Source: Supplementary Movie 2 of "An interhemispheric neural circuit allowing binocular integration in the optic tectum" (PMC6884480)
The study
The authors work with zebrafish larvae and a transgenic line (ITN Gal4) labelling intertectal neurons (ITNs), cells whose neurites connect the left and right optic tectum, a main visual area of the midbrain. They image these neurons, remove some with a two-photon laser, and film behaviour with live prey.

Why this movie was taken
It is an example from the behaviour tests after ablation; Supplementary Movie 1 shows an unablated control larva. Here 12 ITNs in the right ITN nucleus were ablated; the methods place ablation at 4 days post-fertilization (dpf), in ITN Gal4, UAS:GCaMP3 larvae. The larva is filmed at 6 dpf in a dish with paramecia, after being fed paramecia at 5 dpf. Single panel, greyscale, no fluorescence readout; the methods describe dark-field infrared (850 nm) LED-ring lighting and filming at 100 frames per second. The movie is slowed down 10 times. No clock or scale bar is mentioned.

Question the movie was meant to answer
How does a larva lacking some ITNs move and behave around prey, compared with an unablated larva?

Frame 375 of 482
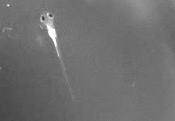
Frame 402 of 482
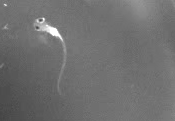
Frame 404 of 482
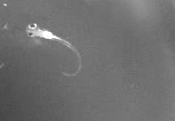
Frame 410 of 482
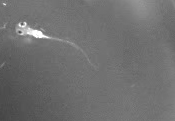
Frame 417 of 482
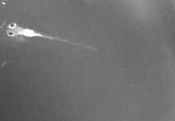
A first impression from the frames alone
The head and trunk sweep across the close paramecium without displacing it, so the prey was probably above or below the fish. At 399 the rod lies against the left side of the front trunk. At 410 a similar rod lies beside the swim bladder on the right, almost at the same place in the dish (my estimate is a shift under about 0.1 mm for a 4 mm larva). The fish had meanwhile turned tens of degrees and driven its head and trunk across that point. A body sweeping through the prey's own plane should push it aside or carry it along. A near-fixed position therefore implies a vertical offset (inference). This is the movie's best evidence on prey depth late in the hunt. If the offset already existed while the prey overlapped the snout (188-317), the missing strike could reflect prey elevation rather than a failed strike decision. It does not prove the earlier depth.

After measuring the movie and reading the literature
Fish passes over or under its missed prey
In one top-view film, a young zebrafish that failed to strike turns across its prey, and the prey then drifts across the fish's trunk, so by then it was above or below the fish, but the film does not show that this was why the strike failed.

What cannot be tested comes first: there is no side view, so neither the direction of the vertical offset, nor its start, nor its effect on the strike can be measured. Everything below is one hunt by one larva.

A larva with some intertectal neurons removed follows a paramecium, does not strike, and turns away. The first reader noticed that the closing turn carries head and trunk across the prey with little displacement, and inferred that it lay above or below the fish.

The observation holds. The background is fixed. The rod lies at (43.0,28.2) left of the trunk at 401 and at (44.4,27.3) right of it at 407, 1.7 px or about 0.07 mm away. The body axis swings about 50 degrees in between, and the body covers that point at 402-403. The rod is not visible at 402-406, and it is then stirred at about 1.3 px per frame.

A second crossing is better evidence. With the trunk aligned and a rod-free reference subtracted, a bright patch moves from the right side (-3 px, 412) across the midline (418) to the left (+2 px, 432), then leaves as a free rod, while the fish hardly moves. In 34 of 34 frames (412-445) it exceeds the maximum of 17 rod-free frames. So in 2 of 2 crossings the prey changed side of the body outline, and the likeliest reading is vertical separation at 402-434.

The further step, that elevation explains the absent strike, is not supported and not excluded. I compared fish and rod in six pursuit bouts. In four the rod moved at least two thirds as far as the fish; in two (181-190, 315-322) the fish closed on it. The rod also swam 0.04-0.22 px per frame during pauses and moved in one bout while still ahead of the snout, so this test cannot fix depth. The offset may be old, or made by drift or by the turn's own flow. Larvae normally strike at prey about 17 degrees above them, so prey above is no reason by itself for not striking.

The control movie has no crossing, its target being lost in front of the snout, apparently taken. The paper scores hunts from above by distance and azimuth; Figs 5 and 6, Supplementary Fig. 5 and the Methods show no elevation. That hunting is three-dimensional is established. What remains is one real instance and a caution about top-view scoring.

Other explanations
1. Prey near the fish's depth, carried over or under the rounded body by the turn's own flow. For: agitation of about 1.3 px/frame just after the turn; rod moved with the fish in 4 of 6 earlier bouts. Against: it reappears only 1.7 px from where it vanished. It still implies a vertical offset at crossing. About 0.35 as the ORIGIN of the offset; not testable from one view.

2. Offset already present throughout the pursuit. For: 2 of 6 bouts in which the fish closed on a rod that moved less than half as far; rod on the snout's outline at 186-210; larvae usually hunt prey above them (PMC6930116). Against: 4 of 6 bouts with matched motion, though self-swimming and flow at a distance weaken that. About 0.35.

3. Offset arising between 317 and 400 by drift of prey or depth change of the fish. No evidence either way. About 0.3.

4. Post-turn rod is another paramecium or a fin. For: hidden at 402-406. Against: place, tilt, no rod left behind on the left, other rods accounted for, tailward exit. About 0.03.

5. Compression or display artefact. Against: 34 of 34 frames above the rod-free maximum; fixed background. Below 0.02.

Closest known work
Nearest, opened: PMC6930116 (Bolton et al. 2019, eLife; passages). Top and side cameras; chosen prey average 19.9 deg above the fish; strike zone 17.4 deg altitude, 0.87 mm; 92.4% of bouts with prey above 0 deg. It says earlier studies typically neglected vertical movement and that the last three bouts of aborted hunts go awry for unknown reasons. Same: prey often lies off the fish's plane. Differs: unablated larvae measured in 3D; no body passing over prey. Left as new here: one anecdotal instance, after pursuit ended, in one ablated larva, read from a top view.
Also opened in passages: PMC7550190 (strike at prey in the upper central field, 0.3-0.7 mm), PMC7383236 (prey detection in the upper visual field, about 30 deg), PMC12237402 (cichlid larvae, nothing on this event).
Search hits only, not opened: PMC7240303, PMC9626256. Mearns et al. 2020 is cited in those papers but my search did not find it.

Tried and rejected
A claim that the prey moved exactly with the snout, and so shared its depth, was weakened after all 6 bouts and 7 pauses were measured: ratios vary, and pause drift reaches 0.22 px/frame, not under 0.1. Local tracking of the target at 375-401 and of the rod after 440 locked onto the fish and was discarded; hand-set windows were used, with 408-409 contaminated by the body edge. Eye detection failed at frame 20 and after about 410; those frames were not used. Trunk-aligned peaks at 411 and 413 were wrong picks. The diffuse patch beside the fish was not calibrated as a depth gauge. Full overlap of rod and snout at 186-210 was not accepted: the residual lies on the outline's right front corner.

